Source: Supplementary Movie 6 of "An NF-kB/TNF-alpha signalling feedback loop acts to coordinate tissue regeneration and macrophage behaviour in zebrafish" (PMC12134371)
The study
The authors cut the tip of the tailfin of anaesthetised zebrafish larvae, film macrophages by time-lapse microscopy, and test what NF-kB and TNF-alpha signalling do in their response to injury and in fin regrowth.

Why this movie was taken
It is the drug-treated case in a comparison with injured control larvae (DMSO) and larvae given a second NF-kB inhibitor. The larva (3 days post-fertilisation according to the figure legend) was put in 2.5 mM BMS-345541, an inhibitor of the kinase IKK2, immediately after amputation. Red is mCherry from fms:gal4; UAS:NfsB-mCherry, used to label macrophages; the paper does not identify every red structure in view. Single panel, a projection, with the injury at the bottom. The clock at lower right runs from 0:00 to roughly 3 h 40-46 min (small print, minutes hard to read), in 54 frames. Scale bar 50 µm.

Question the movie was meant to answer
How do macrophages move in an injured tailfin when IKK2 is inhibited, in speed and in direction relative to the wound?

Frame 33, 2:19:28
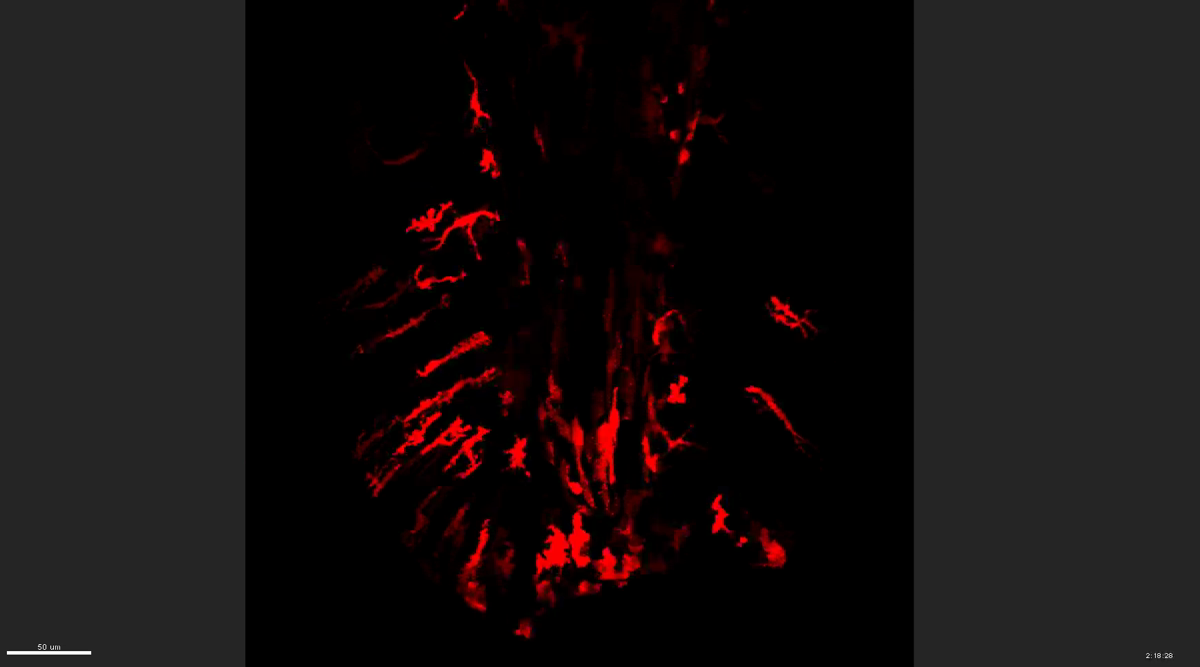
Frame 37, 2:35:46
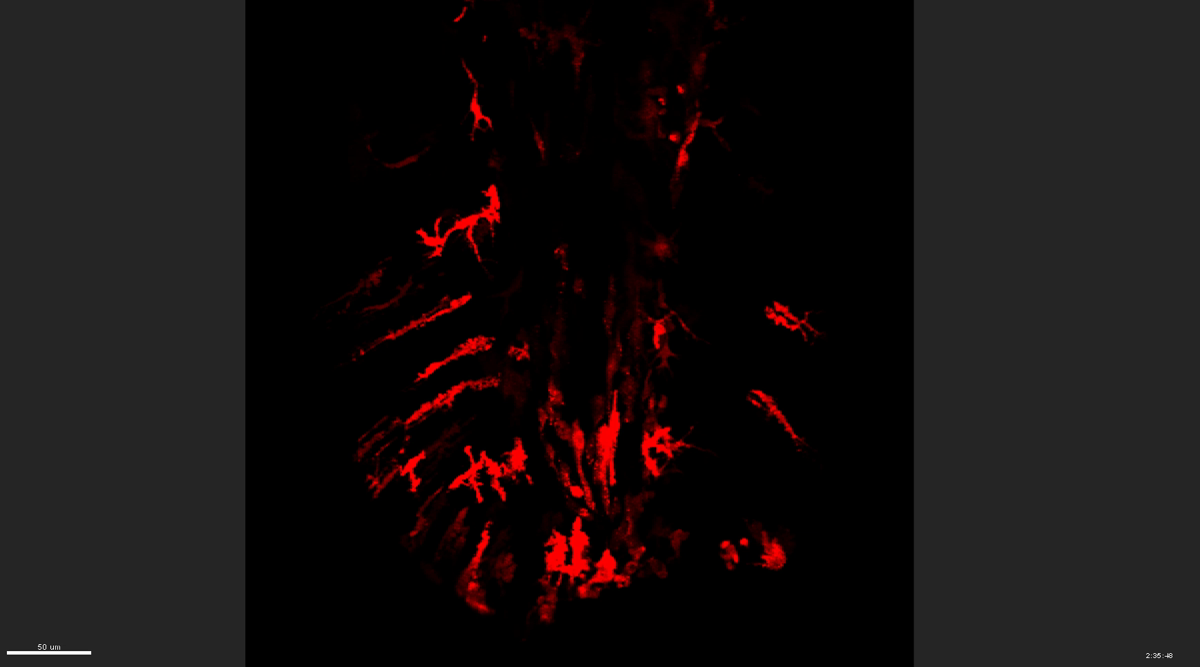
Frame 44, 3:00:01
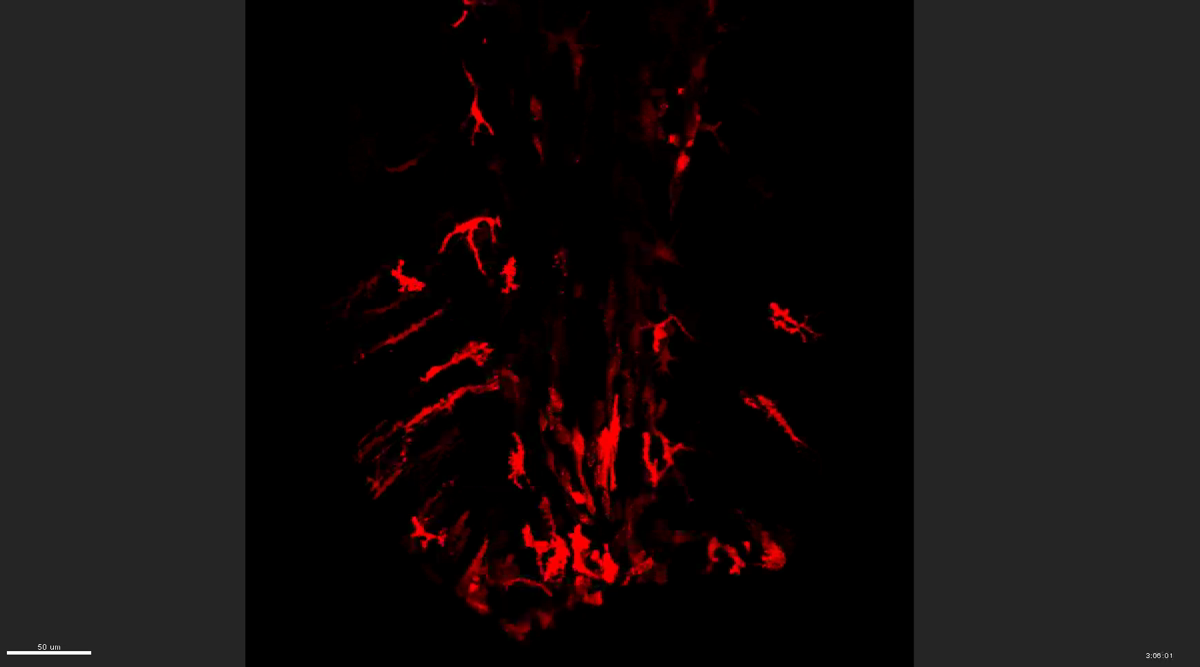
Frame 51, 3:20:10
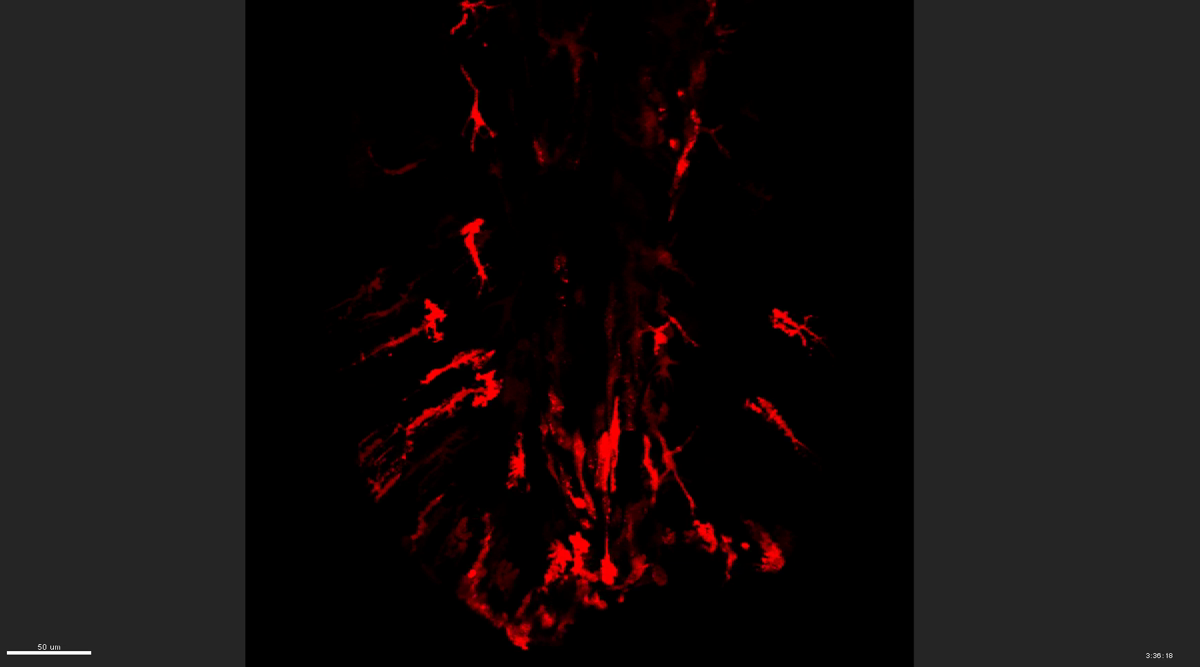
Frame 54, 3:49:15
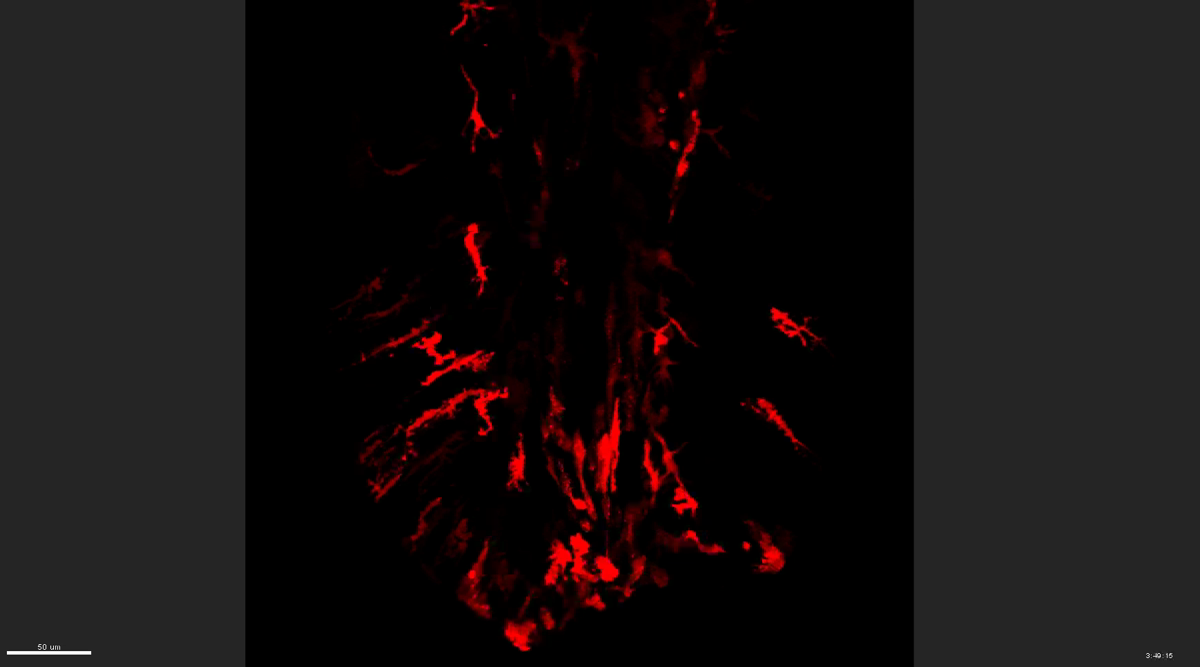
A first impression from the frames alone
A straight midline thread appears between an axial mCherry-positive cell and a rounded stump cell that hardly moves. Seen: no clear thread at frame 49; a faint dotted line at frame 50; a continuous straight thread about 40 µm long at frames 51-52; faint again at frame 54. The rounded body at its distal end stays almost in place against the stump. A retraction fibre should lengthen as the body moves away, so the earlier reading of rear retraction fits poorly. Alternatives (inference): a fast thin protrusion from either cell, a nanotube-like bridge, or an airineme-like thread drawn from an fms-positive pigment-lineage cell by a macrophage. Known: fms is active in the xanthophore lineage, and macrophages pull airinemes from those cells, but that was described at later stages in skin. An existing axon, vessel or notochord-sheath line filling with label, or chance alignment in the projection, remains possible.

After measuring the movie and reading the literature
A brief thin thread above a stump cell
Once, in one drug-treated zebrafish larva, a very thin straight thread appeared for less than about 22 minutes above a rounded red cell that stayed put at the cut tail end, probably a cell finger sent out by that cell, but its source was not proven.

What cannot be settled comes first. There is no z-stack, second marker, faster filming or transfer test, and my automatic count of threads across movies failed. Everything below rests on one event, in one cell of one larva.

At the cut end of the tail a rounded mCherry-positive cell sits below the bright axial spindles. Late in the movie a hair-thin straight line appears between them. It is real: the dark gap reads 0.4 at frame 49, then 25, 72, 146, 111 and 25 over frames 50-54, against at most 14.3 in frames 38-49. It spans about 17 minutes by the clock. Compression makes every twelfth frame sharper, but frame 49 is a sharp one and is empty.

Two corrections matter. The 40 µm length includes an older dim axial tail; only about 20-22 µm is new. The line is also bright at frame 53, so it reaches the tail, in projection, in two frames.

Its source is inferred. For the rounded cell: at frames 50-51 the line is dimmest beside the axial tail, and the same cell top makes short spikes in four earlier frames, 41 and 43-45. Against a clean outgrowth: a dotted line already spans most of the gap when first seen, the axial tail itself brightens from 70 to 91, and the last remnant is nearly even along its length, as if fading. The body stays within about 2 µm, which disfavours a retraction fibre. I put a filopodium-like protrusion from this cell at about 60%, and a process from the axial cell at about 15%. That the rounded cell is a macrophage is likely, because motile red cells gather there in frames 25-35, but it was not tracked continuously.

Airinemes fit poorly: they meander, carry vesicles, involve moving macrophages and are most frequent at metamorphosis. A nanotube is untestable here.

None of four other movies holds an exact repeat. The control larva has one fainter, short-lived line of about 25 µm, source unknown; the JSH-23 larva has a lasting process that a macrophage meets. Two movies were only sampled. So nothing can be said about IKK2 inhibition.

The passages read and Fig. 4, which shows this experiment, report migration only. The nearest opened paper already describes macrophage filopodia that grow and retract. What is left is a single long, straight example at a fin stump: real, but probably ordinary.

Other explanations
1. Thin process from the axial cell, about 15%. For: in line with an older axial tail, which brightens from 70 to 91; a neighbouring stellate cell grows a straight lasting process at frames 43-54. Against: the segment next to the axial tail is the last to fill.
2. Pre-existing axon, vessel or sheath line filling with label, or a line moving into the imaged depth, about 8%. For: straight, axial, near-even fading; S3 shows green axial fibres. Against: uneven filling, earlier spikes at the body. Depth untested.
3. Nanotube-like bridge, about 7%. For: end-to-end signal in 2 frames. Against: no depth or transfer test; brief.
4. Airineme pulled by a macrophage, about 3%. Against: neither end moves, straight, no clear tip vesicle (the one bright spot at frame 50 is unresolved); airinemes are meandering and mostly metamorphic.
5. Retraction fibre, about 3%. Against: body nearly stationary at frames 49-54.
6. Codec, scanner or display artefact, about 2%. Against: present in consecutive frames, empty at sharp frame 49. Other vertical hits were not individually excluded.
About 2% left for others.

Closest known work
Nearest opened: PMC10585809, macrophage filopodia described as very dynamic structures that grow, retract, push or pull. Same: a transient thin process of a probable macrophage. Differs: mouse, cell lines and kidney; no fin wound. Left as new: only this one instance, long and straight, at a larval fin stump.
PMC7479939 (opened): airinemes of zebrafish pigment cells, up to about 250 µm, meandering, needing macrophages. Differs: here straight, short-lived, macrophage not pulling.
PMC12491826 (opened): airineme vesicles and macrophages at SSL 7.5. Same differences, later stage.
PMC6787037 (not opened, abstract): macrophage polarisation and nanotubes. Differs: other setting; transfer not testable here.
PMC9225946 (not opened, abstract): search phase of leukocytes at zebrafish laser wounds with leading-edge actin. Differs: abstract names no such thread.

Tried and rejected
Transient-line detector: 257 hits in the main movie, 32 in S5, 145 in S7, 88 in S19, mostly not thread-like by position and inflated by drift; the printed list stopped before frame 50, so its positive control was never confirmed and it is not used as evidence either way. An earlier run gave no output, one failed on a missing module. Drift and keyframe sharpening as causes: rejected. Retraction fibre: disfavoured, body stationary. Drug dependence: not testable from one event.

